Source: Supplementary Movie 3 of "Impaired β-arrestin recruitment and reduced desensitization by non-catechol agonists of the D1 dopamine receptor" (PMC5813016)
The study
The authors compare drugs that activate the human D1 dopamine receptor, some with a catechol group like dopamine and some without, and test how each affects receptor signalling, β-arrestin and the response to prolonged exposure.

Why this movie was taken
It is one of a set filming live cells given vehicle, dopamine or another agonist; here the drug is SKF-81297, a catechol full agonist (10 µM in the movie description; the related figure legend says 1 µM). The cells are human U2OS cells stably expressing the D1 receptor and β-arrestin2-GFP (green). Imaging is by TIRF microscopy with a 100× objective, which shows only fluorescence at or very near the plasma membrane against the glass. Single panel, one field. The description says filming covers the time before and 10 min after drug addition, but the printed clock, apparently min:s, runs from 00:00 to 03:58 over 192 frames. The moment of addition is not marked in the frames shown. No scale bar is visible in them.

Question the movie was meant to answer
Does the amount or distribution of β-arrestin-GFP at the plasma membrane change when SKF-81297 is added, and if so, when and where?

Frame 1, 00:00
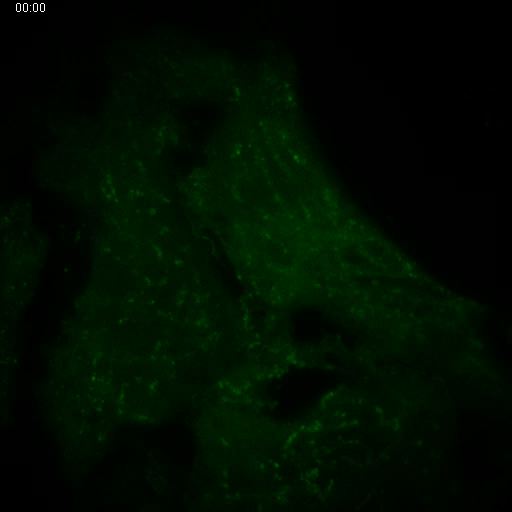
These U2OS cells carry the human D1 receptor in their plasma membrane and β-arrestin2-GFP, normally a mostly cytosolic protein, beneath it. When a catechol agonist such as SKF-81297 binds, the receptor activates Gs and raises cAMP. From other work, receptor kinases then phosphorylate the active D1 receptor on its tail and third intracellular loop, and a receptor lacking these sites fails to recruit β-arrestin (PMC10095280). Bound arrestin blocks further G-protein coupling and links the receptor to clathrin and AP2 for endocytosis. Because TIRF excites only the layer next to the glass, recruitment should appear as a gain of GFP at the basal membrane, often as puncta where receptor–arrestin complexes gather in clathrin-coated pits.

The cells look like a resting, or at least weakly engaged, population, presumably before drug. Several spread cells abut one another, and most of their β-arrestin is a faint, diffuse haze, probably cytosolic protein close to the membrane. Over it lie sparse dim spots and short streaks, some along cell borders and around the gaps between cells. These may be basal arrestin at coated structures, or places where the membrane sits closer to the glass, such as adhesions or folds; GFP alone cannot separate these. This uneven pattern is the baseline against which any recruitment must be judged.

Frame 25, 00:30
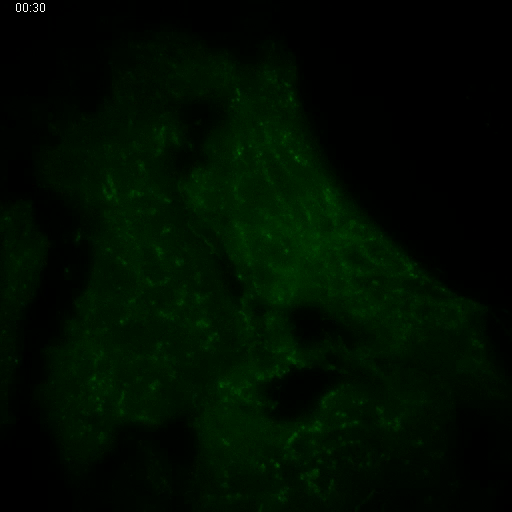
The cells hold their resting distribution: over 30 s β-arrestin shows no net gain at the basal membrane, either as haze or as new puncta. This fits a receptor population not yet driven by agonist.

Most of the brighter spots and short streaks, including those around the gaps between cells, keep their positions and shapes, so they are anchored rather than freely diffusing. That makes stable sites more likely, such as long-lived clathrin plaques or adhesion-associated membrane held close to the glass; a quickly internalising pit would more often appear and vanish, though 30 s is short compared with many pit lifetimes. On average the spots dim by about a tenth while the haze holds steady. They fade to about 00:22 and then partly recover together, so drifting focus, perhaps with some bleaching, explains this better than arrestin leaving.

The thin thread in the slit between the broad cell and its left neighbour moves and becomes less continuous. It probably marks a thin membrane edge shifting over the glass, so its fading reports cell-edge movement, not arrestin redistribution.

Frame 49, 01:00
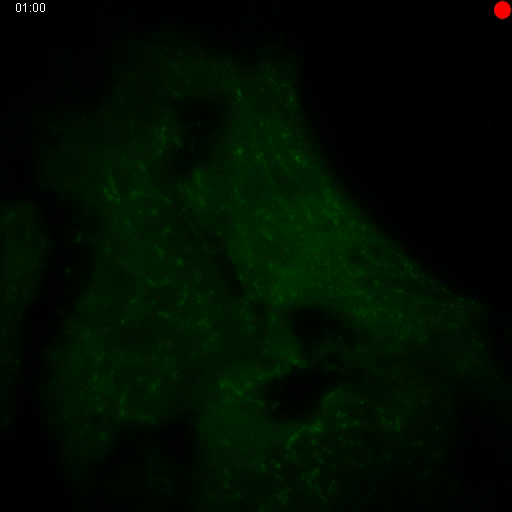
The cells are still in their resting state, with no β-arrestin recruitment to the basal membrane: neither the haze nor the number of puncta rises. A marker dot now appears in the corner of the movie for the first time. It most likely marks addition of SKF-81297, because the same dot comes up at the same moment in the companion vehicle, dopamine and PF-6142 movies; the first minute is therefore the baseline. No response is expected in this same frame, because agonist must still mix in and reach receptors beneath the cells, and receptor phosphorylation must precede stable arrestin docking.

Many anchored spots and streaks persist at the same sites, supporting long-lived structures, although they look dimmer and softer, by roughly another tenth since 00:30, while the haze largely remains. Bleaching or a slight focus shift could explain this as well as arrestin loss. If the dot does mark addition, recruitment should follow as brighter existing spots or new puncta across cells.

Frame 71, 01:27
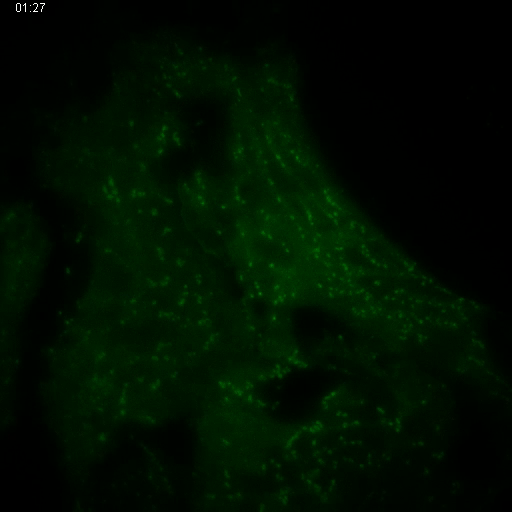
The cells are now recruiting β-arrestin2 to discrete sites on the basal membrane, most likely because SKF-81297 has activated D1 receptors that kinases then phosphorylate. Spots sharpen slightly just after 01:00, probably through refocusing, which makes focus the better explanation for the softening at 01:00. Beyond that recovery, the cells' total signal and their puncta climb from about 01:07, within roughly ten seconds of the marker dot, and keep climbing to 01:27, when puncta carry nearly twice their 01:00 signal. Vehicle-treated cells in the companion movie show no such rise over the same interval.

Arrestin brightens many spots already present and fills others that were barely detectable. The haze between them also rises, by about a tenth in the broad cell, so some arrestin may reach the membrane outside resolved clusters, although light spilling from puncta or a cell settling closer to the glass could add to it. In the broad cell, puncta line up in rows, perhaps where the cytoskeleton or adhesions organise the membrane. Arrestin is therefore probably concentrating with receptors in pre-existing clathrin-coated structures, though clathrin is unlabelled. The puncta largely stay in place, so this shows docking and clustering, not yet internalisation.

Meanwhile a thin membrane edge, probably the broad cell's, starts to advance into the slit beside its left neighbour. This is cell spreading, separate from the arrestin puncta.

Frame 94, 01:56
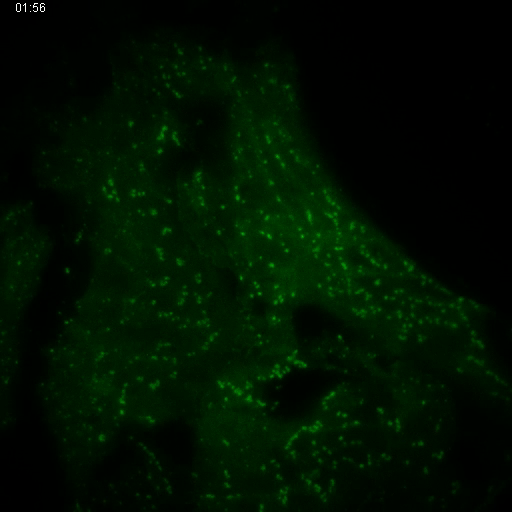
The cells keep loading β-arrestin2 onto the basal membrane, and the response now reaches nearly every cell in view, as expected if SKF-81297 is activating receptors across the population. Puncta nearly double their signal over this half minute. After a brief softening at about 01:31 to 01:33, probably focus, they appear to jump between 01:35 and 01:41, partly because focus returns, but they go on gaining steadily to 01:56, so recruitment clearly outlasts the refocusing.

Arrestin mostly accumulates at sites already occupied, including the rows in the broad cell and the clusters around the gaps. About a tenth of the clear puncta, however, stand where almost nothing was resolved at 01:27. Fine puncta appear in the far-left cell, and a beaded line brightens along a very dim thin cell that fills the lower-left gap, so smaller or newer coated structures may be joining the long-lived ones, and even a cell with little visible arrestin responds. The haze between puncta rises too, by several per cent, so puncta are not brightening at the expense of the nearby haze; the evanescent layer as a whole gains arrestin, probably drawn from deeper cytosol. Most puncta stay put, with no clear wave of disappearance, so internalisation is still not evident.

The membrane edge beside the left neighbour continues to advance, and small puncta lie in or beside the membrane it has just laid down.

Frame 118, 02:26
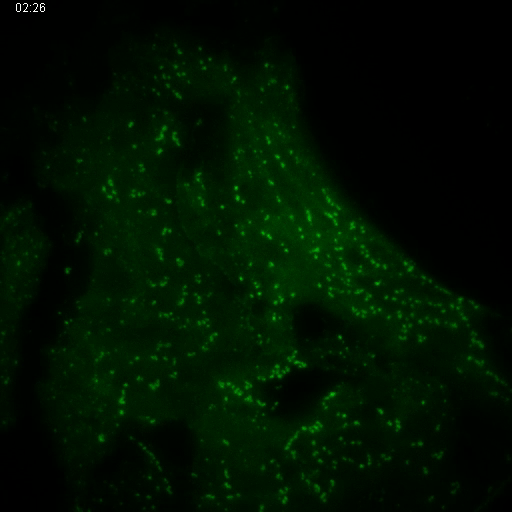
The cells are still recruiting β-arrestin2, but more slowly: puncta gain about a quarter over this half minute, after nearly doubling in the previous one. With the receptors presumably still agonist-bound, a slowing rise is what net docking would show as arrestin release, or loss of complexes from the membrane, begins to catch up; progressive filling of the available coated sites would look the same. No plateau has been reached.

Most larger puncta, including the rows in the broad cell and the clusters around the gaps, hold their places and much of their shape, and they take most of the gain, so arrestin keeps adding at anchored sites. Among the smaller spots, a few fade while slightly more appear, suggesting local turnover at a few per cent of sites. Individual pits may be internalising, but a spot that dims could equally have lost arrestin or shifted in focus. The haze still creeps up slightly and is not drained as the puncta grow. Population-wide clearance from the membrane is not visible.

The slit between the broad cell and its left neighbour has narrowed by about half since 01:56 as the thin edge, probably the broad cell's, spreads across it.

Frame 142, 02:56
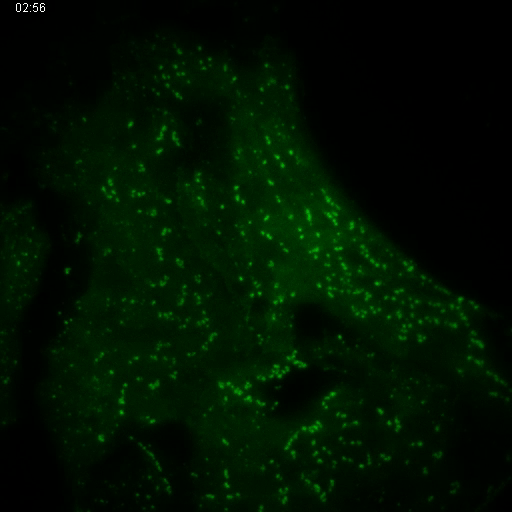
The cells continue to add β-arrestin2 to their puncta: about two minutes after the probable drug addition, puncta have gained roughly another sixth since 02:26, and no wave of loss follows. The haze, by contrast, has levelled off. Fresh arrestin is therefore now going almost entirely into discrete sites, as expected if receptor–arrestin complexes keep gathering in, or being held by, coated structures. The larger clusters, including the rows in the broad cell and those around the gaps, keep their places and nearly their outlines. A few finer spots dim or vanish, and somewhat more appear. This fits turnover at small pits beside long-lived plaque-like sites, although slight focus changes could also hide or reveal faint spots.

A bright punctum need not contain the same molecules throughout, because arrestin may exchange with the cytosol while the coat stays put. Nor does it prove that receptor is still bound: with some other receptors, such as the β1-adrenergic receptor, activated arrestin can remain in clathrin structures after leaving the receptor. Growing GFP therefore shows continuing arrestin engagement at the membrane, while receptor internalisation remains unresolved.

The slit beside the left neighbour is now almost closed by the spreading membrane edge.

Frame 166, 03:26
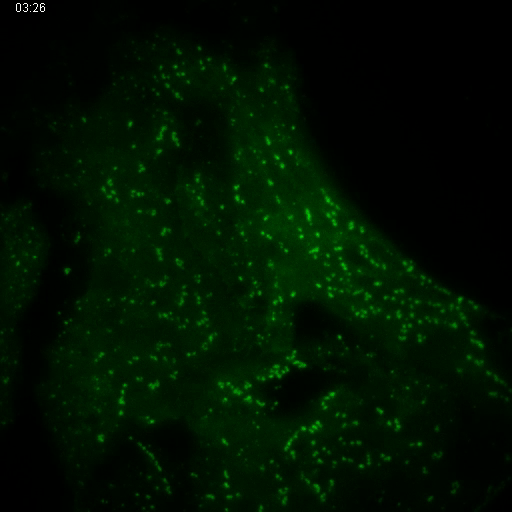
The cells sustain β-arrestin2 at the basal membrane about two and a half minutes after the probable SKF-81297 addition, and recruitment is tapering: puncta gain less than a tenth over this half minute, with no wave of clearance. The rows in the broad cell and the clusters around the gaps keep their places and outlines, so their coat or scaffold is probably longer-lived than an ordinary clathrin pit. In other work, U2OS cells on uncoated dishes have abundant flat clathrin lattices, defined as coats lasting beyond 120 s, beside pits lasting 20–120 s (PMC10225744).

The haze in the broad cell dips by only about one per cent while its puncta still brighten, so the cells show neither bleaching strong enough to mask recruitment nor desensitisation. A few fine spots fade and a similar small number appear, consistent with limited local turnover.

In other work, D1 is a class A receptor: it binds arrestin rather transiently and sheds it near the membrane instead of carrying it to endosomes. Receptors could therefore be internalising here while arrestin cycles back to anchored sites, leaving the puncta looking stable.

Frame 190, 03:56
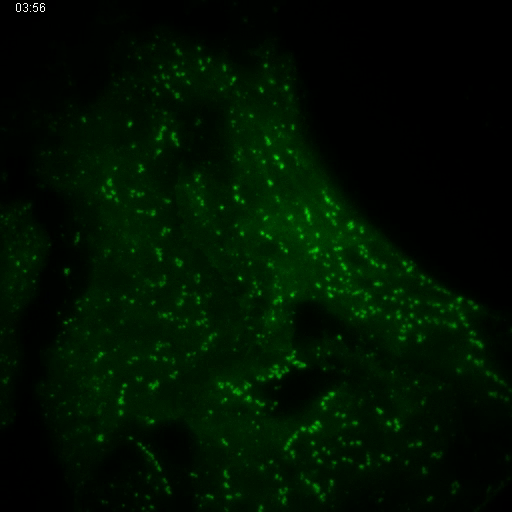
The cells still hold β-arrestin2 at the basal membrane, almost three minutes after the probable addition of SKF-81297, and are only now close to a plateau: puncta have gained about 4% since 03:26. The rows in the broad cell and the clusters around the gaps keep their places and outlines. A few fine spots fade and a similar number appear, so there is no sign of clearance.

Across the movie, arrestin gathers at discrete sites within about ten seconds of the marker dot, gains half of its final signal by about 01:53 and nine tenths by about 03:04, then flattens. The brightest puncta mostly fill sites faintly marked at the start, while many fine ones had no resolved spot before. A smoothly slowing rise is what continued agonist occupancy would produce if active, phosphorylated D1 receptors draw arrestin to clathrin structures faster than it leaves, until the two rates meet. Stable puncta could still hide rapid exchange, or receptors entering the cell without arrestin. Separating these would need labelled receptor and clathrin, and the clock ends too early to show later desensitisation or recovery.

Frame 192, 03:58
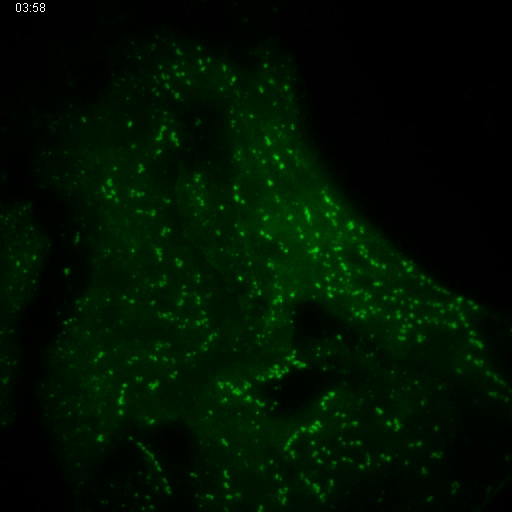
The cells end the movie with β-arrestin2 still held at the basal membrane. Over these last two seconds the puncta keep their sites and the haze does not change beyond flicker, so the cells show neither clearance nor renewed recruitment. The interval is too short to reveal turnover of coated pits.

For the movie's question, the cells do gain arrestin at the membrane, mainly as discrete puncta, most of the gain falling on sites present beforehand, and they keep it there. Puncta end roughly fourfold above the first minute. In the companion movies, puncta rise about three and a half fold with dopamine, only slightly with PF-6142, and not at all with vehicle, so handling, fluid addition or focus alone is unlikely to explain the response. SKF-81297 acting through phosphorylated D1 receptors is the likeliest cause, although each movie is one field and no D1 blocker is shown.

My timings depend on the printed clock: if filming really covered 10 min after addition, everything after the dot would be over three times slower, and the sites longer-lived, than I described. The order of events, a quiet baseline and then a rise that slows towards a plateau, would stand.

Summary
These U2OS cells carry D1 receptors in the plasma membrane and β-arrestin2-GFP mostly in the cytosol. From other work, receptor kinases phosphorylate agonist-bound D1 receptors, and arrestin then docks (PMC10095280), blocks further G-protein coupling and links receptors to clathrin and AP2.

From 00:00 to 01:00 the cells rest: arrestin forms a diffuse haze with dim, anchored spots and streaks, and no net recruitment occurs. A marker dot at 01:00 very probably signals SKF-81297 addition. Arrestin gathers in puncta from about 01:07 in nearly every cell. Its gain is steepest up to about 01:56, apart from a focus dip near 01:32 whose recovery exaggerates the jump to 01:41. It mostly adds to pre-existing sites, while finer puncta also appear, including in a very dim cell in the lower-left gap. The haze rises by about a fifth and levels off near 02:26.

Puncta keep gaining at a falling rate, reaching nine tenths of their final gain at about 03:04 and nearly flat by 03:58. Larger clusters stay in place while a few fine spots come and go. Docking probably approaches balance with arrestin release, but GFP alone cannot show exchange or receptor internalisation. Separately, a thin membrane edge spreads across the slit between the broad cell and its left neighbour, closing it by about 02:56.

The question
Yes: β-arrestin2 both increases and redistributes at the basal membrane, concentrating in discrete puncta across nearly all cells. Compare 00:00 and 01:00, where spots are dim over haze, with 02:26, where the same regions hold bright, separated puncta, and with 03:26 and 03:58, where they are retained and brighter still. The gain begins within about 10 s of the marker dot by the printed clock, and puncta end roughly fourfold above baseline.

The companion movies support a drug effect. The dot appears at the same moment in all four; afterwards puncta do not rise with vehicle (they end about a tenth lower), rise only slightly with PF-6142, and rise about three and a half fold with dopamine. The answer on when stays partial, because the clock conflicts with the stated 10 min. Each movie is also a single field, so the sizes are examples, not averages. Focus flicker affects fine timing, not the sustained gain.

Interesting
First, nearly nine in ten of the brightest final puncta fill sites already faintly marked in the first minute and persist to 03:58, against about one in five of the dimmest. Receptors may be captured by long-lived flat clathrin lattices, which are abundant in U2OS cells on uncoated dishes (PMC10225744), with some basal arrestin already there. I am confident of the persistence, moderately of the lattices. Labelled clathrin and receptor, with FRAP of arrestin, would test this; a D1 inverse agonist would test whether basal spots reflect constitutive activity.

Second, puncta align in rows in the broad cell and along some cell margins, including a beaded line in the lower-left gap. Actin or adhesions may position coated sites. The alignment is clear; the cause is a guess, and in other cells clathrin plaques overlap little with stress fibres and survive loss of actomyosin tension (PMC5511353). Actin and integrin αvβ5 labels, then brief actin disruption, would test it.

Third, the far-left cell forms mainly fine, mostly new puncta, whereas the broad cell forms larger clusters at old sites. Receptor or arrestin expression, or adhesion, may set site size. Confidence is low, because only part of that cell is visible. Quantifying expression and puncta size across many cells would help.

